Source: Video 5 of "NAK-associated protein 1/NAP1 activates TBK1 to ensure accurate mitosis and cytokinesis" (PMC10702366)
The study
The authors ask which adaptor protein acts with the kinase TBK1 during mitosis, and examine human cell lines in which NAP1, a TBK1 adaptor known from innate immunity, is removed. In the near-diploid line DLD-1 they tagged endogenous NAP1 with FKBP12 F36V, so that adding the ligand dTAGv-1 causes rapid degradation of NAP1.

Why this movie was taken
It is one of several live recordings of dTAGv-1-treated FKBP12 F36V-NAP1 DLD-1 cells; an untreated cell is shown in a separate movie. Cells were asynchronous, transiently transfected with H2B-mCherry (red, nuclear/chromatin marker; brightness varies from cell to cell), pretreated with 1 µM dTAGv-1 for 1 h before imaging and kept in it. Single panel, red channel only, 40× objective. One image every 3 min; the printed clock (read as h:min, which fits 73 frames) runs from 00:00 to 03:36. Playback is 4 frames per second. No scale bar is visible in the frames shown.

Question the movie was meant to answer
How do cells depleted of NAP1 behave over time, and if any divide, how does the division proceed and what is its outcome?

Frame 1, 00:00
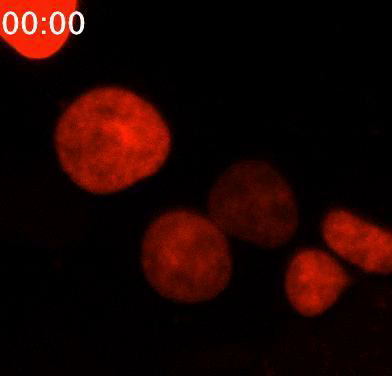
These DLD-1 cells, human colorectal cancer cells with a near-diploid genome, are being watched through their chromatin: H2B-mCherry is built into nucleosomes, so it reports how DNA is packed and partitioned. In a normal division, chromatin condenses, the nuclear envelope breaks down, spindle microtubules align the chromosomes at a metaphase plate, sister chromatids separate to opposite poles, and cytokinesis leaves one nucleus per daughter. TBK1 is known from other work to be active in mitosis, but kinases of this type need adaptors to place and activate them. Here the candidate adaptor, NAP1, has been targeted for degradation for an hour, and the test is whether division still runs properly without it. Spindle, membrane and NAP1 itself are unlabelled, so their behaviour must be inferred.

At the start, all the nuclei whose interiors can be read are in interphase: chromatin is diffuse and mottled within smooth outlines, with darker patches that are probably nucleoli, and no condensed chromosomes. One nucleus is clearly larger than its neighbours, perhaps because it has replicated its DNA and is in G2, or because an earlier failed division raised its ploidy; size alone cannot decide. Brightness differences mainly reflect uneven transfection, and the nucleus at the edge is too saturated to stage.

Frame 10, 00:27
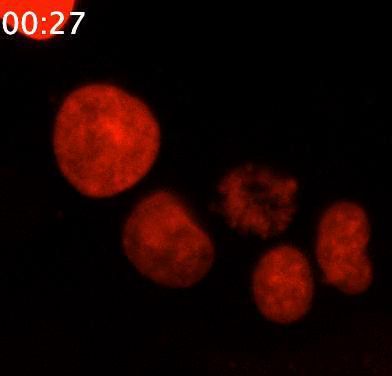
The dimmest cell has entered mitosis, so about an hour and a half in dTAGv-1 has not kept it from condensing its chromosomes. Its chromatin is still diffuse at 00:12, grainy by 00:18 and drawn into separate threads within a still rounded boundary by 00:24, as expected in prophase when CDK1 and condensins compact the DNA. By 00:27 the smooth outline has given way to a ragged one with projecting chromosome arms, so the nuclear envelope has probably broken down between these last two time points, marking prometaphase. The chromosomes surround a darker centre; in other human cells such a ring forms around the early spindle, though a vacated nucleolar space could look similar.

The neighbouring nucleus flattens and dents on the side facing this cell, probably because the mitotic cell is rounding up and pressing on it. The other readable nuclei, including the largest, keep diffuse interphase chromatin while some shift and change shape.

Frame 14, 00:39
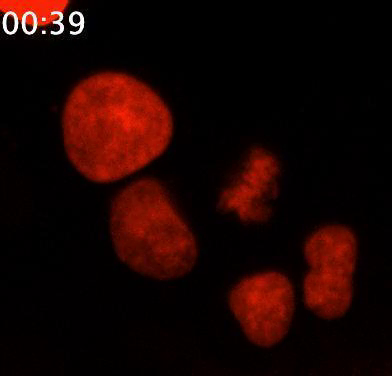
The dividing cell is gathering its chromosomes towards an equator, so its kinetochores are probably capturing microtubules of a working spindle despite dTAGv-1 treatment. The chromosomes remain an open, ragged cluster until 00:33, then form an oblique band by 00:36, which is denser by 00:39. A change this abrupt may combine congression, driven by microtubules and motors, with the spindle turning so that a ring seen end-on is now viewed from the side. The plate is not yet clean: chromatin bulges from one face near its lower end, either late-aligning chromosomes or part of a tilted plate. About 12 minutes after the likely envelope breakdown, this is still within ordinary prometaphase. In other cells, unattached kinetochores hold back anaphase through the spindle checkpoint.

The interphase nucleus below is displaced and becomes wedge-shaped, and the elongated one is newly notched on the side facing the mitotic cell, perhaps as neighbouring cells yield to its rounding.

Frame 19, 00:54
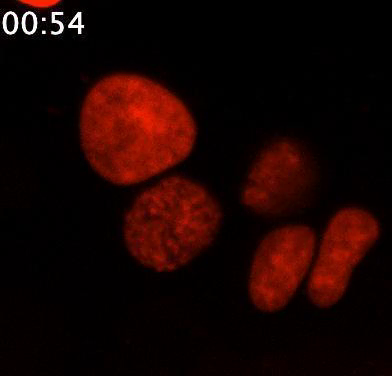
A second cell is now entering mitosis, the one whose nucleus earlier flattened against the first mitotic cell. Its nucleus rounds up by 00:45 as the chromatin turns grainy, and by 00:54 distinct threads fill a still smooth outline. This is prophase condensation, with the envelope probably intact, so a second cell enters mitosis under dTAGv-1.

The first cell appears to complete much of its congression. At 00:42 some chromatin still lies off one face of the band, but by 00:45 it has joined a tighter, more upright plate, supporting late alignment. From 00:48 the chromatin becomes broad, dim and partly blurred. The spindle has probably tilted, carrying part of the plate out of focus. Anaphase with the sister sets at different depths could look similar, but no two separated masses are visible. The dimming therefore should not be read as decondensation.

The two interphase nuclei below move closer to the first mitotic cell while their chromatin stays diffuse, and the wedge-shaped one relaxes to an oval.

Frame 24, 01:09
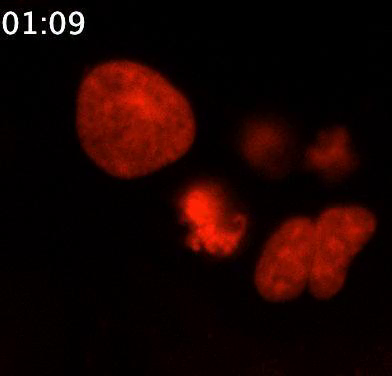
The first cell has separated its chromosomes into two sets, so NAP1-targeted treatment has not stopped it from reaching anaphase. At 00:57 its chromatin is still one broad, grainy patch. By 01:00 there are two masses, one far out of focus, and they are clearly apart by 01:06. This supports a tilted spindle with its poles at different depths. Separase has presumably cut cohesin once the checkpoint was satisfied, roughly 30 to 35 minutes after envelope breakdown, an ordinary duration for human cells. By 01:09 the blurred and the lobed set carry nearly equal total H2B signal and together almost all of the mother's, so the chromatin was probably shared evenly, although gain or loss of a few chromosomes, or a small laggard hidden by defocus, would not show. Cytokinesis cannot be judged without a membrane marker.

The second cell enters prometaphase between 00:54 and 00:57, when its smooth nuclear outline breaks into a ring of chromosomes. The ring tightens until 01:03, then collapses into a dense, curved cluster by 01:09, probably through congression and spindle turning. One chromatin arm still projects, so alignment looks incomplete. The largest nucleus stays in interphase.

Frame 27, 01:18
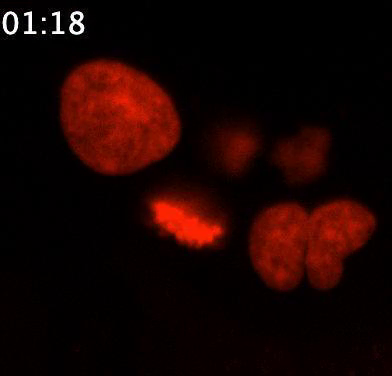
The second cell has brought nearly all its visible chromosomes onto a metaphase plate, about 20 minutes after its envelope broke down. At 01:12 most chromatin already forms a dense bar, but a small piece lies well off one face, probably one or a few chromosomes near a pole. By 01:15 that piece is gone and a bump projects from the same face of the plate; by 01:18 the bump has largely merged. The straggler probably congressed, as plus-end-directed motors such as CENP-E do in other cells, though it could have left the focal plane. The plate also swings steadily toward a flatter angle, so the spindle is probably being turned by cortical dynein pulling on astral microtubules. No sister separation is visible yet.

The first cell's two chromatin sets stay apart without moving much farther. The lobed one becomes broader and dimmer, consistent with telophase decondensation, although defocus could contribute. The other nuclei remain in interphase.

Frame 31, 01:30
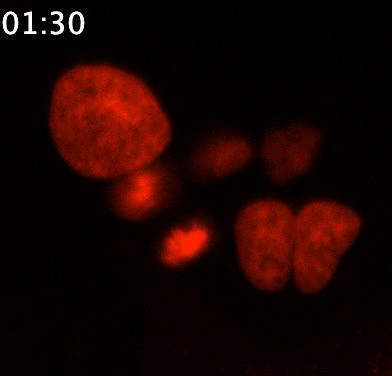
The second cell also enters anaphase, roughly half an hour after its envelope broke down. Its chromosomes still form a plate at 01:21, then appear as a broad, clefted patch at 01:24, from a tilting plate, early sister separation or both. By 01:27 they are in two ragged sets, with irregular chromatin strung between them. This could be lagging chromosomes, a bridge or long trailing arms. By 01:30 the sets are compact and apart with no link visible, and they hold nearly equal total H2B signal, together matching the mother's. The strand has therefore probably been drawn into a set or resolved, and gross missegregation is unlikely, but misplacement of one or two chromosomes, or thin chromatin out of focus, could be missed. Kinetochore-fibre shortening and spindle elongation probably drive the separation.

The first cell's two chromatin sets become broader and smoother, and the blurrier one elongates. They are probably decondensing inside re-forming envelopes, which supports telophase, though their final separation into two cells remains unseen. The other nuclei, including the largest, stay in interphase.

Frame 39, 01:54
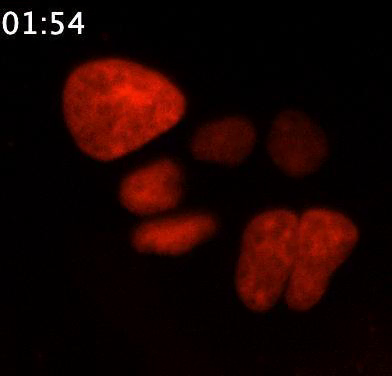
The second cell is leaving mitosis and rebuilding two nuclei. Its compact chromatin sets are still dense at 01:39, then broaden and dim until both are smooth-edged at 01:54, about half an hour after anaphase began. Falling CDK1 activity and phosphatases probably let the chromatin decondense as envelopes re-form and import resumes. One daughter nucleus is notched at 01:45 and mostly fills in by 01:54. No bridge or micronucleus is visible, so the earlier strand has left no obvious trace, though fine ones could be missed.

These two nuclei also move back toward each other after 01:39 and lie close together by 01:54. Re-spreading daughters can do this after normal cytokinesis, but so can nuclei sharing one cytoplasm after it fails; H2B alone cannot decide.

The first cell's nuclei stay well apart and become rounder and more even, consistent with early G1. The largest nucleus flattens beside the nearest daughter, perhaps under pressure as that cell re-spreads, but stays in interphase.

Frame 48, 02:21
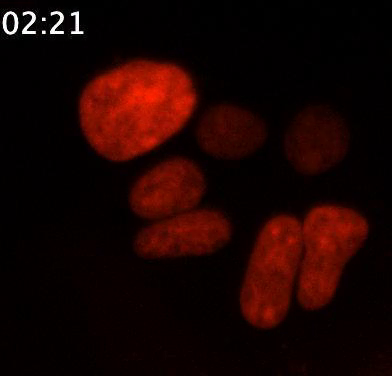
The second cell's daughters continue into what is probably early G1, as their nuclei swell and their chromatin loosens. Between 01:54 and 02:21 both nuclei broaden while H2B signal dims, and mottling with darker patches, perhaps re-forming nucleoli, becomes clearer from about 02:06. The largest nucleus keeps most of its brightness, so bleaching alone is unlikely to explain the dimming; nuclear import probably enlarges the nuclei and dilutes their histones, with flattening as the cells re-spread.

These two nuclei remain closely apposed, with facing sides nearly parallel and no visible micronucleus or bridge. Persistent pairing keeps a shared cytoplasm possible, but the older pair of interphase nuclei lies just as close, so proximity is weak evidence for failed cytokinesis.

The first cell's nuclei round up and drift slightly farther apart, which fits separate daughters without proving abscission. The largest nucleus loses its tapered end but shows no condensation, so no third division has begun.

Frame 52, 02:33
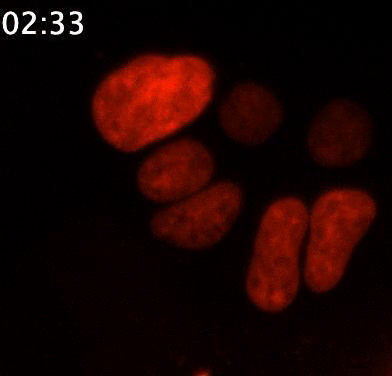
The cells that divided are settling into interphase, and no new mitosis begins. The second cell's lower daughter nucleus changes most: from a narrow bar at 02:21 it broadens gradually into a half-moon, with its flatter side still facing its sister. Its H2B signal looks slightly more dilute, with distinct dark patches, which fits continued early G1 expansion and probably re-forming nucleoli. The sister nucleus barely changes. The pair keeps its spacing, so one or two cells remain undecided.

The first cell's nearer nucleus rounds up, and its pair stays well separated, with no micronucleus visible in either pair.

The largest nucleus moves closer to the upper daughter and gains a shallow dent on its opposite side, while one older interphase nucleus develops a waist. These are probably shape changes under cytoskeletal and neighbour forces, since chromatin stays diffuse. Most nuclei also shift the same way, so colony movement or stage drift could account for much of the displacement.

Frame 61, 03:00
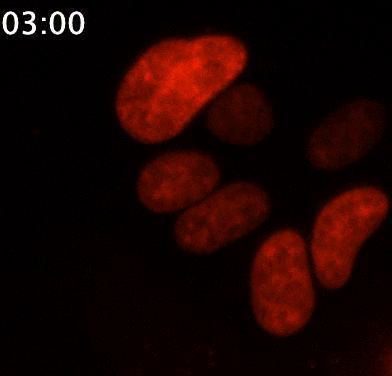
The cells that divided are now 1.5 to 2 hours past anaphase and remain in interphase, with one smooth, diffuse nucleus at each daughter position and no visible bridge or micronucleus. The first cell's nuclei move farther apart, and the farther one stretches from round to oval from about 02:42. This is probably two re-spread, independently moving daughters, which strengthens but does not prove successful cytokinesis. The second cell's lower nucleus changes from a half-moon to an even oblong by 02:48, then slides along its sister. Their centres separate only slightly, so a shared cytoplasm remains possible.

The largest nucleus reverses its earlier approach to the upper daughter. It lengthens beside the first cell's nearer nucleus, and their facing sides flatten against each other, probably from crowding between migrating cells. Its chromatin stays uncondensed; three hours without mitosis does not separate G2 from higher ploidy, since interphase can last much longer. The older pair also reshapes, one losing its waist and the other becoming bean-shaped.

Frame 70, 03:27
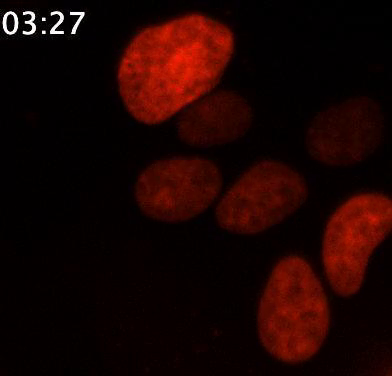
The second cell's daughter nuclei are now moving apart. The lower one slides steadily along its sister throughout the interval, so that flank-to-flank contact becomes an end-to-side arrangement with nearly half again the distance between centres. This favours two daughters migrating separately and weakens the case for a shared cytoplasm, although nuclei can also move within one cell. The first cell's nuclei separate further too, as the nearer one slips between the largest nucleus and the upper daughter, flattening as it goes. All four remain diffuse and smooth-edged, as expected in G1.

The largest nucleus may be the next to enter mitosis. It shortens and rounds, losing its shallow dent, and from about 03:24 its chromatin looks slightly more granular. The second cell showed similar rounding and graininess before its chromosomes resolved, so this is possibly very early prophase condensation. The change is small, only just beyond the nucleus's earlier fluctuations; no distinct threads are visible, its outline remains smooth, and a focus change could also sharpen its texture.

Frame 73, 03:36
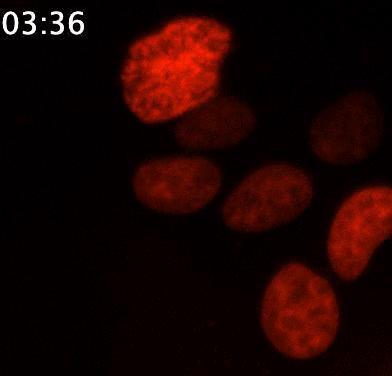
The largest nucleus is now entering mitosis, which supports the tentative prophase call: its chromatin stays only faintly granular through 03:33, then within one 3-minute step resolves into thick threads with dark gaps by 03:36. CDK1 and condensins are probably compacting replicated DNA, so this cell was in G2 shortly before, though higher ploidy remains possible. Its margin turns bumpy and, from about 03:33, gains a notch near the first cell's adjacent daughter. In other cells, dynein and centrosomal microtubules dent the prophase envelope, but neighbour pressure could also do this. Chromosomes still fill one bounded territory, so envelope breakdown is not evident.

The second cell's daughter nuclei part slightly further, while the first cell's keep their spacing. All four stay diffuse, and an older egg-shaped nucleus merely rounds.

The recording ends with two divisions that each yielded two nuclei with nearly equal H2B signal and no visible micronuclei, and a third whose outcome is unseen. NAP1-targeted treatment thus did not block mitotic entry or anaphase here, but cytokinesis remains unproven.

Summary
A dividing cell compacts its DNA, dismantles its nuclear envelope, and uses spindle microtubules to align and separate sister chromatids before rebuilding two nuclei. H2B-mCherry reports the chromatin steps; spindle and envelope events are inferred. Two dTAGv-1-treated DLD-1 cells carried out this sequence. The first condensed its chromosomes from about 00:18, probably lost its envelope by 00:27, formed a plate by 00:36–00:45 and had two chromatin masses by 01:00. The second was in prophase at 00:54 and prometaphase by 00:57. It formed a plate with a late-aligning piece at 01:12, and had two sets by 01:27, briefly joined by a strand. In each division the two sets shared the H2B signal almost equally, then decondensed into smooth interphase nuclei, and no micronuclei were visible. The second pair came back together around 01:54, then moved apart, mostly after about 03:00. The largest nucleus stayed in interphase for over three hours, looked slightly more granular from about 03:24 and reached prophase by 03:36.

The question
The movie answers partly. Cells treated to deplete NAP1 still entered mitosis (00:27, 00:54, 03:36), aligned their chromosomes (00:45, 01:18) and separated them (01:00, 01:30). From likely envelope breakdown to visible separation took roughly 30–36 minutes in the first cell and 24–33 in the second, against about 24–30 in the untreated cell of Video 1. Each produced two nuclei with similar H2B content (02:33, 03:36). Other treated cells fared worse: one in Video 2 kept condensed chromosomes for over three hours and ended with a single nucleus, and one in Video 4 split its chromatin very unequally. Outcomes after treatment are thus variable. In other cancer cells, TBK1 inhibitors blocked progress beyond metaphase and produced multinucleate cells (PMC4682058); neither cell here arrested like that. The later separation of nuclei favours two daughters per division, but without a membrane marker, cytokinesis failure and binucleation cannot be excluded. The third division's outcome is unseen. NAP1 loss is not shown here, and two complete divisions cannot reveal subtle delays or infrequent failures.

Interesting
1. Chromatin stretched between the second cell's separating sets at 01:27 and was gone by 01:30. It could be a lagging chromosome, perhaps from the piece that aligned late at 01:12, a bridge, or trailing arms. The sets then held H2B equal to within a few percent, which argues against gross missegregation but could not reveal one misplaced chromosome. The strand is clear; its cause and any link to NAP1 are uncertain. Faster z-stacks with centromere and ultrafine-bridge (PICH) markers, with and without dTAGv-1, would test this.

2. The second cell's daughter nuclei re-approached, stayed paired for about an hour, then slid apart. This could reflect re-spreading sisters still joined by a midbody, or nuclei sharing cytoplasm. I moderately favour separate daughters. Membrane and tubulin markers, or photoactivating cytoplasmic dye in one daughter, would decide.

3. The largest nucleus entered prophase, so large size did not prevent mitotic entry. At the start it covered about 1.4–1.7 times the area of the two nuclei that soon divided, so G2 growth alone may not explain its size. It may be a flatter G2 nucleus or a polyploid one from an earlier failed division; confidence is low, since H2B brightness follows transfection and cannot report ploidy. Centrosome and chromosome counts, or tracking its lineage from before dTAGv-1, would distinguish these.

